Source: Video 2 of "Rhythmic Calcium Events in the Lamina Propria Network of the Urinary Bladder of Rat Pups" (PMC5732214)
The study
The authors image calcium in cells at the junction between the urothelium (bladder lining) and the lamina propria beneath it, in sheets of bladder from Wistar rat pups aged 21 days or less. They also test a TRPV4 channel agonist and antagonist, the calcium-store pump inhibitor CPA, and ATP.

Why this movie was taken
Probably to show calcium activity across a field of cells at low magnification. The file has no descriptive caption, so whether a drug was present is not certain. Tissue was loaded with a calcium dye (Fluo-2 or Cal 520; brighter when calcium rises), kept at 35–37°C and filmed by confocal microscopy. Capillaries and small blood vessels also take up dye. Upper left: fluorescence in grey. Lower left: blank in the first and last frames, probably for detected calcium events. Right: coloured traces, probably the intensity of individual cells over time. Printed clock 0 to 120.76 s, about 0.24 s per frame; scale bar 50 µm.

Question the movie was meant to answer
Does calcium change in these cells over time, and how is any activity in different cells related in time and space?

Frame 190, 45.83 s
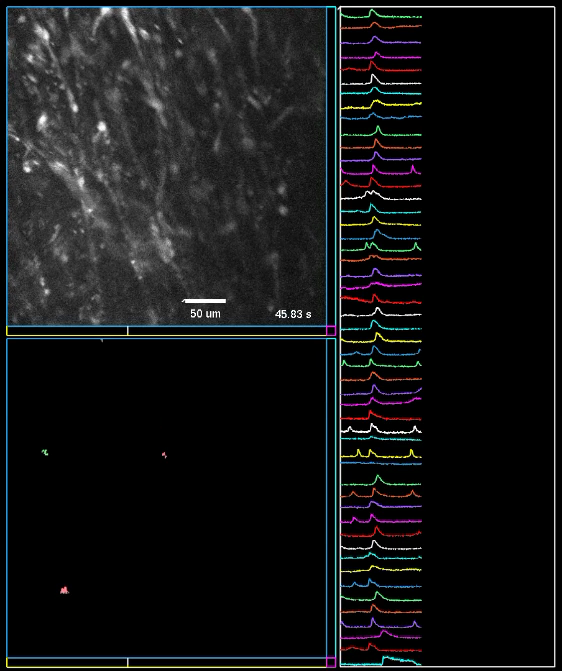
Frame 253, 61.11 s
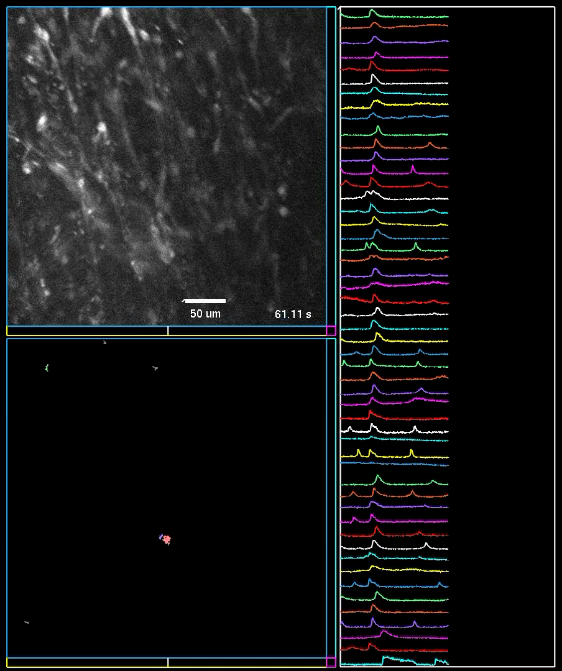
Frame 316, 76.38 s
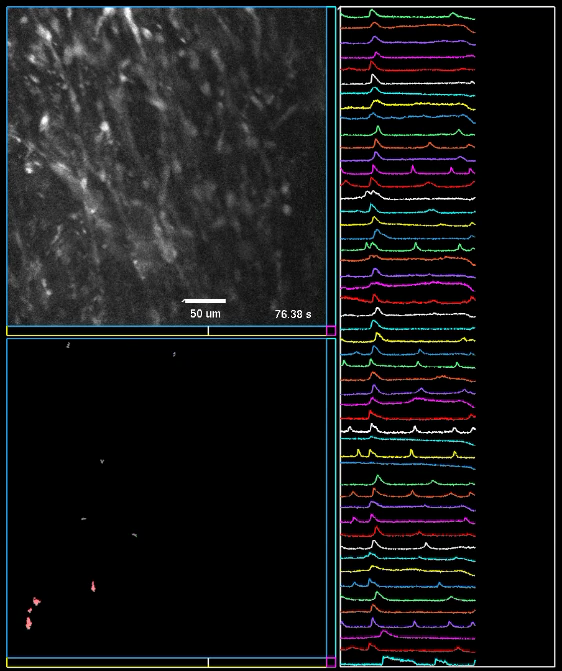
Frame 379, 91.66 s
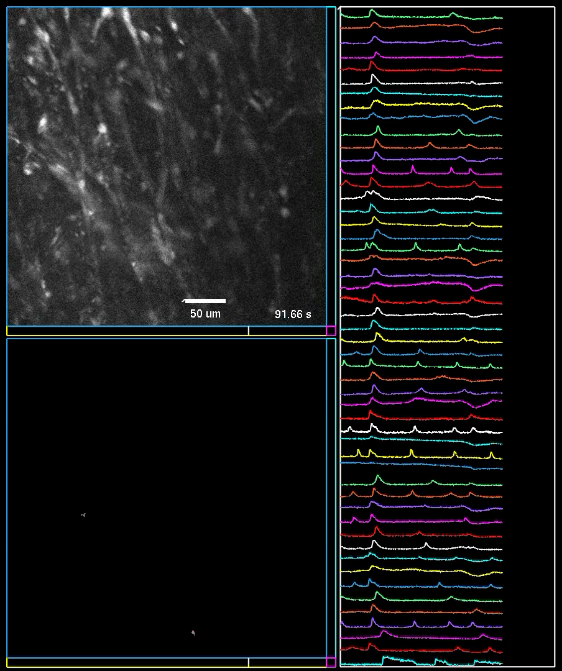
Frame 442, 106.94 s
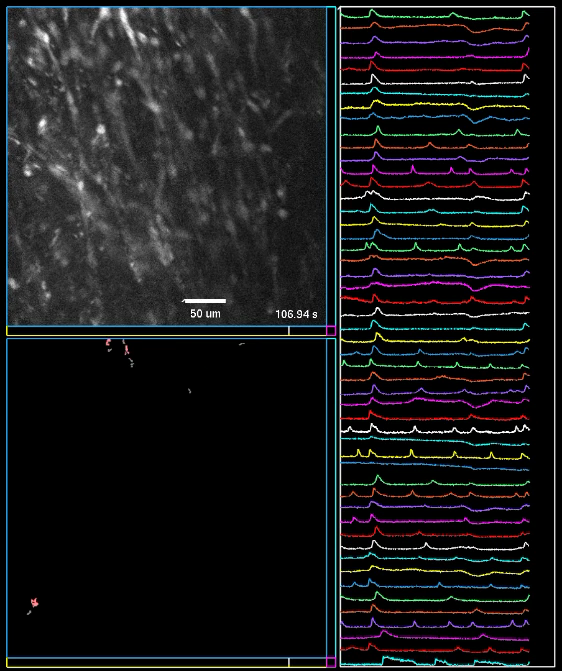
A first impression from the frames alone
Tissue pull and calcium recruitment come apart: the strongest pull goes with the weakest wave. The notes measured a 3-4 µm pull in wave 2, against 1-3 µm in waves 1 and 3. Yet only about half of the sampled sites fired in wave 2, and the bright-body side slid about 3 µm while hardly brightening. The pull came with or just before the calcium rise. If contraction of these cells caused the pull, more calcium should mean more pull. Inference: the force probably comes from elsewhere, such as detrusor, muscularis mucosae or tissue outside the field, and stretch may contribute to calcium signals but is not enough alone.

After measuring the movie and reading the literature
Weakest bladder calcium wave moves tissue furthest
In one sheet of rat-pup bladder lining, all three calcium waves dragged the tissue back toward where the wave came from; the second, reversed wave lit fewest or second-fewest cells yet moved the tissue furthest, apparently because the field was towed from beyond its right edge, and the bright left side shortened only in the two waves in which its own cells lit up.

First the limits: this is one field of one preparation, with three waves. The tests that would show cause (myosin block, muscle removal, imposed stretch, a wider view) cannot be run here.

The first reader's numbers hold. Wave 2 moves the tissue furthest (4.1 µm against 2.3 and 3.0) and recruits 60 of 101 sites against 85 and 78. The weakness is mainly on the left (14 of 37); on the right 19 of 22 fire. But displacement says how far tissue is carried, not where force is made.

The missing fact is direction. Waves 1 and 3 run left to right, wave 2 right to left, all near 60 µm/s. In 3 of 3 waves tissue moves back toward where the wave came from, and hardly at all between waves. A travelling contraction would do this.

On the left, where the bright bodies lie, tissue shortens 2.2% and 2.7% in waves 1 and 3, about 1-2 s after calcium. In wave 2 calcium there falls about fourfold and the tissue does not shorten; this is not focus loss. So the slide without brightening, the first reader's main evidence, was passive towing. On that side calcium and shortening go together.

Elsewhere they do come apart. In wave 2, middle and right cells fire at about 62-112% of their amplitude in other waves while their tissue is stretched 1-2% without clear shortening. Counting four strips in three waves, calcium precedes shortening clearly in only 6 of 12, and within a wave calcium and shortening barely correlate. No general rule can be claimed. A pull from beyond the right edge fits wave 2, since that edge moves most and first, but it is inferred.

Does stretch trigger calcium? It leads calcium in 6 of 12 wave-strips, 3 of 4 in wave 2, but any moving contraction stretches tissue ahead of it. Against a required role, 56 of 57 isolated transients had no prior stretch above 0.5%, and the left fired in waves 1 and 3 without it. Against sufficiency, about 1% stretch went with 14 of 37 left sites in wave 2.

Brightening alone made negligible false strain and an imposed stretch was recovered. The source's Figure 3 already reports the reversed, partial wave; none of its seven figures or its supplement shows tissue movement. The nearest paper opened describes shortening beside elongation across whole juvenile rat bladders. What is left as new is strain and calcium together at cell scale; who pulls remains unknown.

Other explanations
1. First reader: force comes from elsewhere and is unrelated to local calcium. For: wave 2 middle and right (2 regions stretched while firing), weak within-wave correlation, no shortening after isolated transients. Against: its main evidence, the bright side sliding without brightening; that side slid without shortening, and shortened 2-3% in the two waves when it brightened. Complete independence: about 15-20%. Narrower claim, that wave 2 was pulled from outside the field: about 75%; outside is not seen.
2. Stretch drives or helps carry the calcium. For: stretch leads calcium in 6 of 12 wave-strips, 3 of 4 in wave 2. Against: a moving contraction stretches tissue ahead of it anyway; the left strip in waves 1 and 3 fires with no detectable prior stretch; 56 of 57 isolated transients have no prior stretch above 0.5%; in wave 2 about 1% stretch went with only 14 of 37 left sites firing. Sufficient alone: about 5%; contributory within waves: about 20%.
3. The visible elongated cells contract along their length. Against: structure axis 64-70 degrees, principal shortening 169-175 degrees. Not excluded, since a broad planar wave can only strain along its travel direction. About 20%.
4. Stage drift. A slow drift is present, but wave motions are non-uniform, delayed across columns and reverse sign. About 2%.
5. Brightness or focus artefact. False strain from brightening negligible. Focus: left detail and brightness preserved in wave 2. After waves 2 and 3 fine detail in the middle and right drops by about 10-16%, so some out-of-plane shift or imperfect correction there cannot be excluded. As main cause about 3%.

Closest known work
Nearest: PMC6335571 (opened by keyword), isolated juvenile rat bladder: spreading micromotions with local shortening while other areas elongate. Same: bladder wall towed and stretched beside a contracting area. Different: whole-organ scale, no calcium. Left as new: strain and calcium measured together at cell scale in the lamina propria layer, with one reversed wave in which cells fire in stretched tissue.
PMC5732214 (source, opened): same recording, reversal and partial recruitment, no mechanics.
PMC12143780 (opened): stretch runs ahead of contraction in frog skeletal muscle; same mechanics, different tissue and speed.
PMC7432121 (opened): cultured human suburothelial interstitial cells answer mechanical stimuli with calcium waves; no tissue strain. It cites much faster stretch-evoked waves in rat bladder wholemounts.
PMC11458798 (opened): slow calcium waves with contraction in embryonic gut muscle; not bladder.
PMC3541194 (opened): guinea-pig bladder interstitial cells; movement treated as artefact, and muscle in mucosal sheets may be muscularis mucosae or superficial detrusor.
PMC5841802 (opened): no matching passages. PMC3033037 and PMC3154706: not in the open collection, not read, so prior reports there cannot be excluded.

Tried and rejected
First ROI set of 614 maxima rejected: clipping made false peaks on bright bodies; replaced by 101 separated sites. Cubic-fit strain not used for timing because smoothing spreads stretch; raw two-point strain with bootstrap used. Video1 rejected as a replicate. Brightness, imposed-stretch and focus controls run. Tests that went against the reading: within-wave block correlation weak; w3 right-hand strips show uncertain or no calcium-before-shortening; no shortening after isolated transients; some loss of fine detail in middle and right after waves 2 and 3.

